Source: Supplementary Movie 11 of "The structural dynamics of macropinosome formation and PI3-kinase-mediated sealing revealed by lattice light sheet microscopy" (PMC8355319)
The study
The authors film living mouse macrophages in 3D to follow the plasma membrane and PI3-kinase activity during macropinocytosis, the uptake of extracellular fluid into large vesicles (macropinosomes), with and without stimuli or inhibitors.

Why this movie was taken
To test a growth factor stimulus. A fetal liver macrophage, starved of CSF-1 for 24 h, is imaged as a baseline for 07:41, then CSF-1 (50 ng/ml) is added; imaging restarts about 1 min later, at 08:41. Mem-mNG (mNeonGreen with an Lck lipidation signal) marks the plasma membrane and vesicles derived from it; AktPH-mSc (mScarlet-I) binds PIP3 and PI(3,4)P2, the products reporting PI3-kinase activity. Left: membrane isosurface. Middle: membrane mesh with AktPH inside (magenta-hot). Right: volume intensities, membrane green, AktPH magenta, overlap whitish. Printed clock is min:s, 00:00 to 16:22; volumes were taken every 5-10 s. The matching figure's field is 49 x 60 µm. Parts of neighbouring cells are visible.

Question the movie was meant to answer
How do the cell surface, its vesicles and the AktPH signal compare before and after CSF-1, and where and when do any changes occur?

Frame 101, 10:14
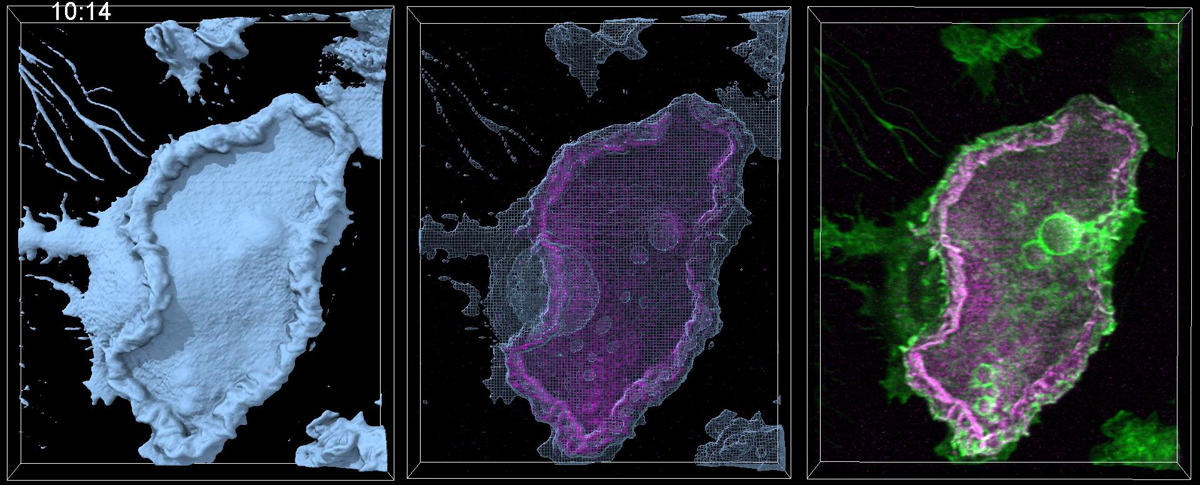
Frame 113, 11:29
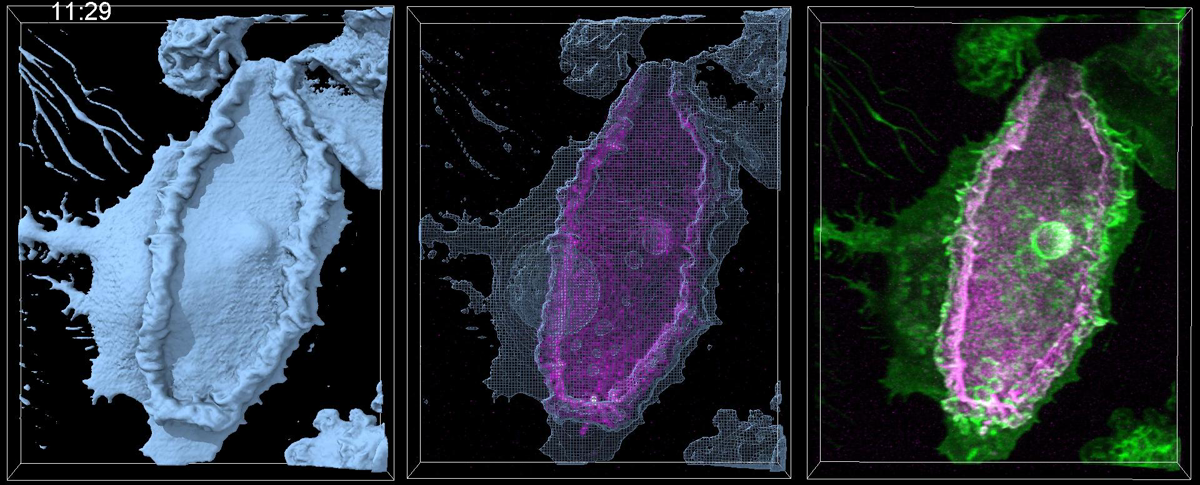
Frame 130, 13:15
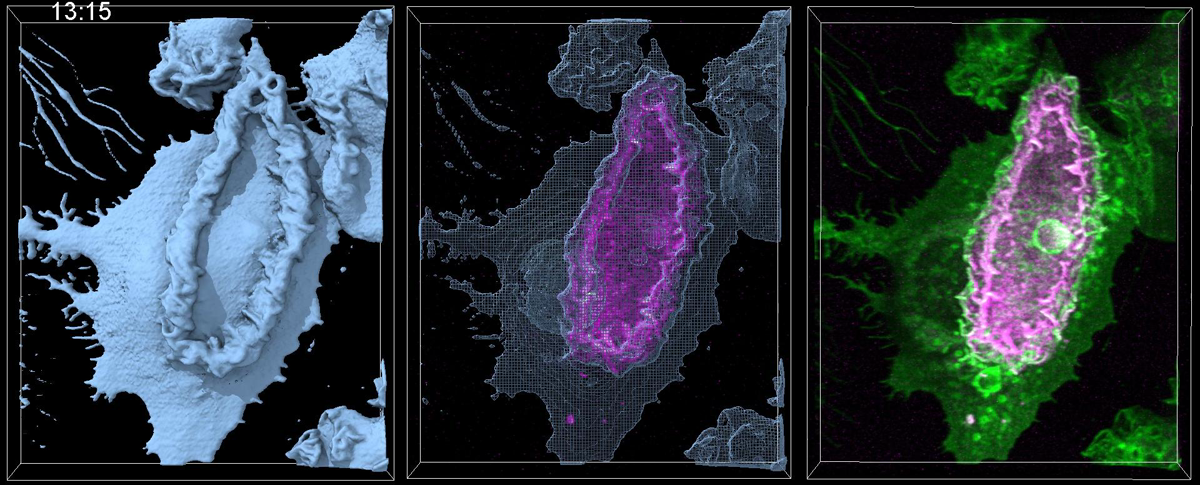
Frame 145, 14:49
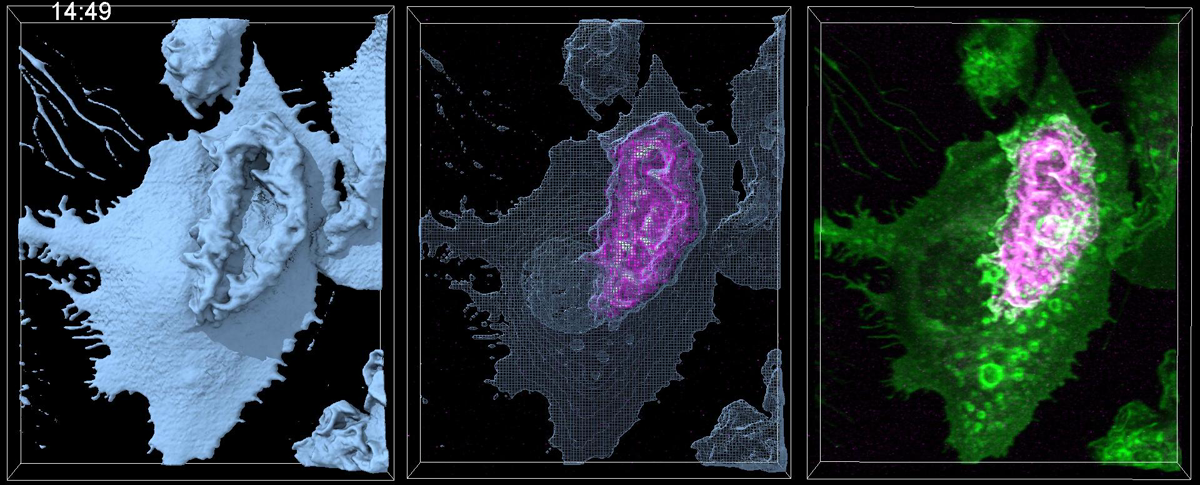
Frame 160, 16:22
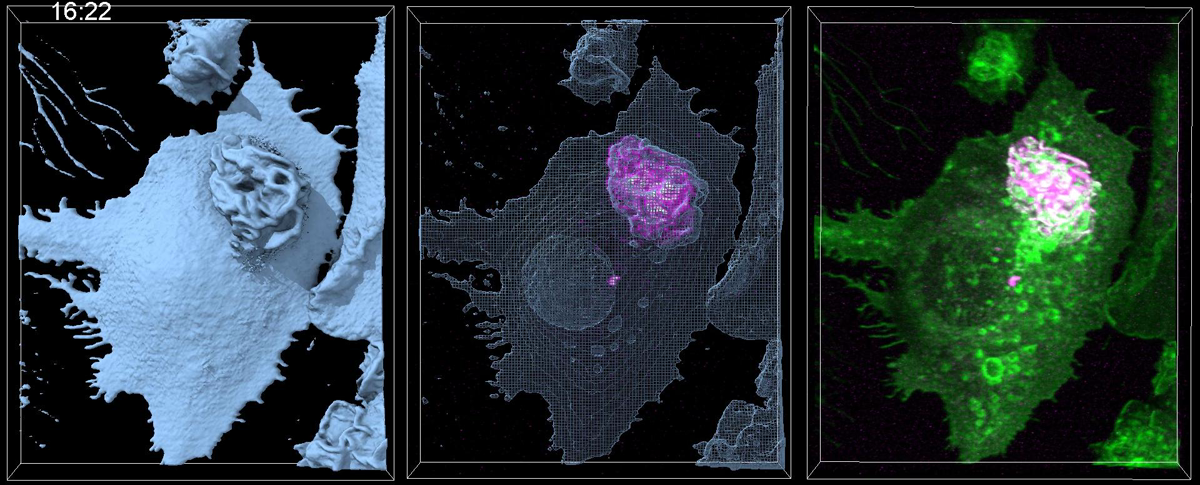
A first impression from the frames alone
AktPH drops below its starved level everywhere outside the ring. Seen: after the ring forms, AktPH nearly vanishes outside it, and over the nucleus it falls below its pre-CSF-1 level while Mem-mNG does not, although CSF-1 presumably reaches the whole cell. Inference: two causes may combine. The domain may draw free AktPH from the cytosol, or the outside membrane may be actively inhibited. If the probe is depleted, low AktPH outside does not prove low PIP3 there, which matters for reading this reporter in any cell with one dominant patch.

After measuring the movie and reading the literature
One PIP3 patch may drain AktPH elsewhere
In the one macrophage filmed, after CSF-1 the PI3-kinase reporter gathers inside a closing ring and fades several-fold over and beside the nucleus, then partly returns as the ring shrinks, which could mean, though this is untested, that the patch uses up the free reporter.

The mechanism proposed here could not be tested: one cell (1 of 1), one movie, a rendered projection without slices, total reporter or volume marker. One indirect test, in LPS-treated cells, came out against it.

What is seen. When this starved macrophage receives CSF-1, a ring-shaped ruffle sweeps inward and the PI3-kinase reporter AktPH gathers inside it. In 3 of 3 regions with a usable baseline, over and below the nucleus, AktPH fell 4.1-7.5-fold below its level just before CSF-1, while the membrane marker over the nucleus hardly changed. As the patch shrank, AktPH partly returned in 5 of 5 outside regions; the distant lobe went from 11.7 to 20.5 while two neighbouring cells stayed flat. The first reader did not report the return. 'Everywhere' is too broad: the tail left its box at the restart and ruffles spoil the lobe's baseline.

The reporter was already dimming before CSF-1, the nuclear signal halving in 7.7 min. The minimum lies below that trend in 3 of 3 regions, but by as little as 1.35-fold at the nuclear edge, and by the end one region is back on its trend line. Bleaching cannot cause the return but may contribute to the fall.

What is inferred. The panel shows the brightest voxel in each column. If only membrane PIP3 had gone, free reporter in nucleus and cytosol should still shine. It is dim, and what remains is strongest around the nucleus. A large patch binding most of a limited supply of free reporter would explain this, alongside real loss of PIP3 outside. I put it at 60%. Active inhibition outside is untested.

What counts against it. The displayed patch signal peaked one to two minutes or more before the nuclear minimum and was already falling, and release from the patch was not measured because of saturation. The starved signal may have come from membrane. In the LPS movie the nuclear signal fell as the patch shrank; in the LY294002 movie AktPH rose in the cell body, but so did green. No other opened movie, 0 of 4, has a fluorescent CSF-1 ring.

The paper, in Fig. 6 and its text, reports AktPH 'nearly undetectable in the rest of the cell' and credits a diffusion barrier. In what I read it does not compare with the starved level, mention the return or consider reporter shortage. Competition between PIP3 probes and Akt is documented (PMC11812570). What is left is a caution for reading Fig. 6, not a new mechanism. Dividing by a free fluorescent protein, as done before in macrophages, would test it.

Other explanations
1. Real clearance of PIP3 from outside membrane, by confinement or active inhibition. For: sharp boundary at the ring, fall coincides with its passage; the authors' barrier reading. Against as sole cause: it should leave or raise free probe, yet the column maximum fell. About 70% that it contributes, 25% that it alone suffices if the starved maximum was membrane signal. Active inhibition itself is untested.
2. Photobleaching. For: baseline fall 0.05-0.19 per min. Against: authors state under 5%; minimum lies below trend in 3 of 3 regions; 5 of 5 outside boxes recover. About 10% as main cause; it may contribute.
3. Thinning or spreading. For: the cell spreads, and the thin region above the nucleus fell to about 0. Against: a maximum projection depends weakly on thickness. Mem-mNG is not a volume marker, so not excluded. About 10% as main cause.
4. Display scaling, or green hiding magenta. Against: background steady, mesh panel agrees, patch rises while outside falls. About 3%.
5. Scattered light from the patch causing the late rise. Against: the distant lobe rises too. Under 5%.
Rivals 1-3 can act together with depletion.

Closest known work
PMC8355319 (source, opened): nearest. Same movie; already reports AktPH nearly undetectable outside and credits a barrier. Left as new: level below the starved one over the nucleus, partial return, and the depletion caveat (inference).
PMC11812570 (opened, passages): nearest other paper. Over-expressed PIP3 biosensors sequester the lipid and outcompete endogenous Akt. Same reporter and stoichiometry theme; there the lipid is limiting rather than the probe, and there is no ring.
PMC4310286 (opened, passages): M-CSF-stimulated macrophages, YFP-AktPH divided by free CFP to correct for thickness; the control needed here. No depletion result in the passages read.
PMC5813501 (opened, passages): review of PIP3 patches in circular ruffles, diffusion barrier and feedback; no probe depletion in the passages read.
PMC9264614 (opened, passages): Hep3B dorsal ruffles; BtkPH moves from cytosol to ruffles, PIP3 can also form outside; fixed cells.
PMC5481797 (abstract only): mass-conserving model of dorsal ruffles, for actin.
PMC3244989 and PMC3507227 (diffusion and confinement in macrophage ruffles): tried, not in the open collection, so they could contain the finding.
That PH probes leave the cytosol on strong PI3K activation is established knowledge; my direct search found no paper to cite.

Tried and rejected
Tail box: off the cell after CSF-1, so its fall was discarded. Lobe baseline: crossed by ruffles. Mask-based outside mean: before CSF-1 it selects only thin edges (14-16 units), so gives no baseline; it would show a fall to only about 6.3 and a return to 15.9, i.e. to its pre-CSF-1 value. Summed projection intensity: not total probe, so its fall from 4,840 to 1,545 was not counted as probe loss, nor as release from the patch. Top-right neighbour box: crossed by the filmed cell.
Movie 7 (LY294002): cell-body AktPH 69 -> 86 by 03:00 while bright area fell 4,092 -> 2,274 px, but green rose 55 -> 75 in the same pixels and AktPH returned to 74 later. Movie 13 (LPS): nuclear signal fell 46 -> 30 as the patch shrank about 11,000 -> 2,000 px, against depletion; background drifts 18-33 and ruffles cross the box. Movie 14: viewed only, no measurement.

